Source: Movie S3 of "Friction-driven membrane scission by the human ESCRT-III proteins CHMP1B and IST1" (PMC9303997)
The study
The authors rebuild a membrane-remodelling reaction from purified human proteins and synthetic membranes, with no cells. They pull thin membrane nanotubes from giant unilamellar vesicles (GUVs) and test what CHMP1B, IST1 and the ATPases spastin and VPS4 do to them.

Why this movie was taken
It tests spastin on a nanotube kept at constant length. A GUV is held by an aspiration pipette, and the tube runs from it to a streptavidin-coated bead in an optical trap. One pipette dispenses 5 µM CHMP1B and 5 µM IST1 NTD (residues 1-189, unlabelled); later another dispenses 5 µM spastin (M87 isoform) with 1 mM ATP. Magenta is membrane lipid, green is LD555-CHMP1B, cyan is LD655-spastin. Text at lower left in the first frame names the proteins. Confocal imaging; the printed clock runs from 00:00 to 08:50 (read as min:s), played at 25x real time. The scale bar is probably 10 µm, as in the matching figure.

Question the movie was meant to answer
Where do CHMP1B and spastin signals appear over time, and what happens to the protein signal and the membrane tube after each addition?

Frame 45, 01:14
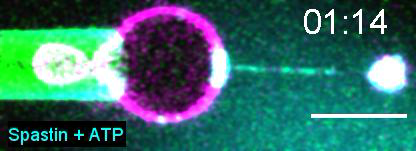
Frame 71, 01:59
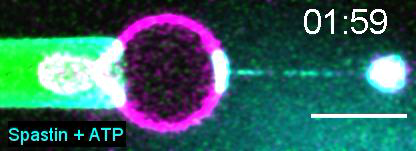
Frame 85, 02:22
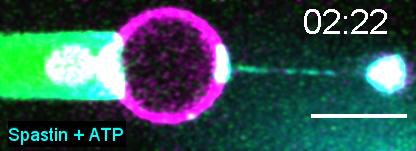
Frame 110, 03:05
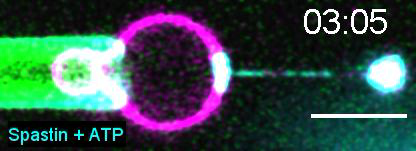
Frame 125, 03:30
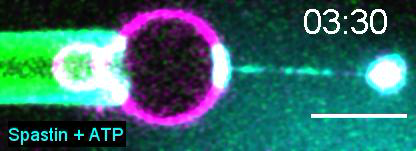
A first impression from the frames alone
Spastin loads for minutes, and most stays bound after washout without dismantling CHMP1B. Seen: spastin on the coat keeps rising while soluble spastin thins (02:22-03:05) and during later waves. When free spastin disappears by 08:16, most remains, falling by about a quarter by the end while CHMP1B holds. Known: single MIT contacts have low-micromolar affinity and would be expected to release quickly. Inference: retention suggests multivalent hexamers, rebinding, or an engaged but stalled state on CHMP1B tails. Slow loading suggests that sites open gradually or that spastin assembles on the coat. ATP delivery is not visible, so inactive enzyme is also possible.

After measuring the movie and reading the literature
Spastin loads slowly, then clings to ESCRT coat
On the single membrane tube that could be examined, the enzyme spastin built up for minutes on both protein-coated stretches, and most of it was still there about 25 seconds after visible free enzyme was gone, but what holds it was not tested.

Spastin is the microtubule-severing relative of VPS4. Here it is puffed, with ATP, onto one nanotube carrying CHMP1B-IST1 coat. The first reader saw minutes of loading, and retention after washout without loss of CHMP1B.

What is missing comes first. Only one movie contains spastin, the washout lasts about 30 s, and no no-ATP, mutant, photobleaching or competitor test exists for this tube. Mechanism is therefore untested.

Loading is seen on 2 of 2 coated stretches. At moments nearly free of haze, signal reads 128, 569 and 790 on one, and 121, 400 and 770 on the other. During the 3-minute dip signal does not fall, but a rise is clear only on the GUV-side stretch. Later waves saturate the display.

Retention is also seen on 2 of 2 stretches. After haze vanishes, spastin declines 0.68 % per second (CI 0.39 to 1.0) for 25 s. The total loss is 12-25% from the clipped pre-washout level or 35-38% from the single peak frame, so 'a quarter' is only one possible figure. CHMP1B shows no significant trend then, and is no lower than when spastin arrived, but is 18% below its pre-spastin level on both stretches. The step coincides with a display change and is unresolved.

Location is mixed evidence. Both gaps clear, to 4% and 26%, and the uncoated GUV rim shows no spastin above haze. Yet 5 of 10 CHMP1B-poor bins pass the same retention cut as 16 of 19 CHMP1B-positive bins. Drift may explain two, but the near-bead segment gains signal, and the brightest spot holds little CHMP1B. Fig. 4E shows the same bead-ward overhang.

I favour a quick, weak pool plus a slow-leaving pool mainly on coat. Avidity between multivalent spastin and polymerised CHMP1B was predicted and fits, but local rebinding and spastin self-assembly remain live. A stalled motor has no support. Gradually opening sites are unnecessary, since one-step binding to an uneven supply gives a similar rise, with imperfect fit. Dead enzyme is unlikely in general: the paper's spastin is active in other assays.

The paper reports immediate binding, colocalization and no uncoating; I found no kinetics or washout there. On microtubules spastin dwells about 10 s in ATP. What remains new is modest: slow loading and short-term retention on one ESCRT-III-coated tube. A no-ATP or MIT-mutant washout, with spastin photobleaching, would decide.

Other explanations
1. Rebinding from free spastin hidden below display black. For: dense sites, 25 s window. Against: gaps clear. Cannot be excluded; 35% as a substantial contributor.
2. Spastin self-assembly or aggregation, on coat ends or debris. For: CHMP1B-poor spot keeps growing; near-bead segment gains signal; bead surface stays cyan. Against: 16 of 19 CHMP1B-positive bins retain. 30%. Donor quenching (LD555 to LD655) hiding CHMP1B at the spot is possible but the bead-side position (cols 326-332) had CHMP1B of only 0-30 before spastin.
3. Engaged but stalled motor. No evidence either way; 7%.
4. Inactive enzyme or no ATP at the tube. Paper's spastin hydrolyses ATP and disassembles microtubules; this aliquot and local ATP untested; 10%. AMPPNP-like long dwell exists on microtubules.
5. Gradual opening of sites. Not required: one-step binding driven by uneven haze rises without a lag, though residuals are large; 10%.
6. Focus, haze or display artefact for the whole effect: under 5% for loading; likely contributes to the frame 293→294 step and late plateau.
7. Photobleaching for the slow loss: possible; then true release is slower.
(Not mutually exclusive.)

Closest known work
Nearest: PMC9477494 (opened, passages): spastin MIT binds CHMP1B, CHMP3 and IST1; says polymers and hexamers should give high avidity. Same idea; solution affinities, no membrane kinetics.
PMC9303997 (opened): same movie; colocalization and no uncoating; no loading or washout kinetics found.
PMC3521757 (opened, passages): delta227 spastin on microtubules, dwell about 10 s in ATP, 56 s ATP-gammaS, over 254 s AMPPNP. Same enzyme, different substrate and construct.
PMC5665648 (abstract only): continuous Vps4 exchange on yeast endosomal ESCRT-III; different ATPase, in cells.
PMC5716660 (abstract only): Vps4 pore binding of ESCRT-III peptide.
Left as new: the minutes-long loading and the roughly 25 s retention on a CHMP1B-IST1NTD tube, from one movie.

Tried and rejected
On-tube intensity in haze or saturation (near-haze-free windows used instead). CHMP1B in late haze (green clips). Off-rate from the loading fit: zero fits equally well (A rms 108.8 vs 108.4, B 71.0 vs 71.0). Frames 310-313 excluded: pattern shifts and a magenta blob crosses. GUV-rim fit at frame 305 top-right missed the rim. Fixed-column bin count kept but is confounded by pattern drift. The first draft stressed the cleared gap and left out the near-bead segment; added here as counter-evidence.

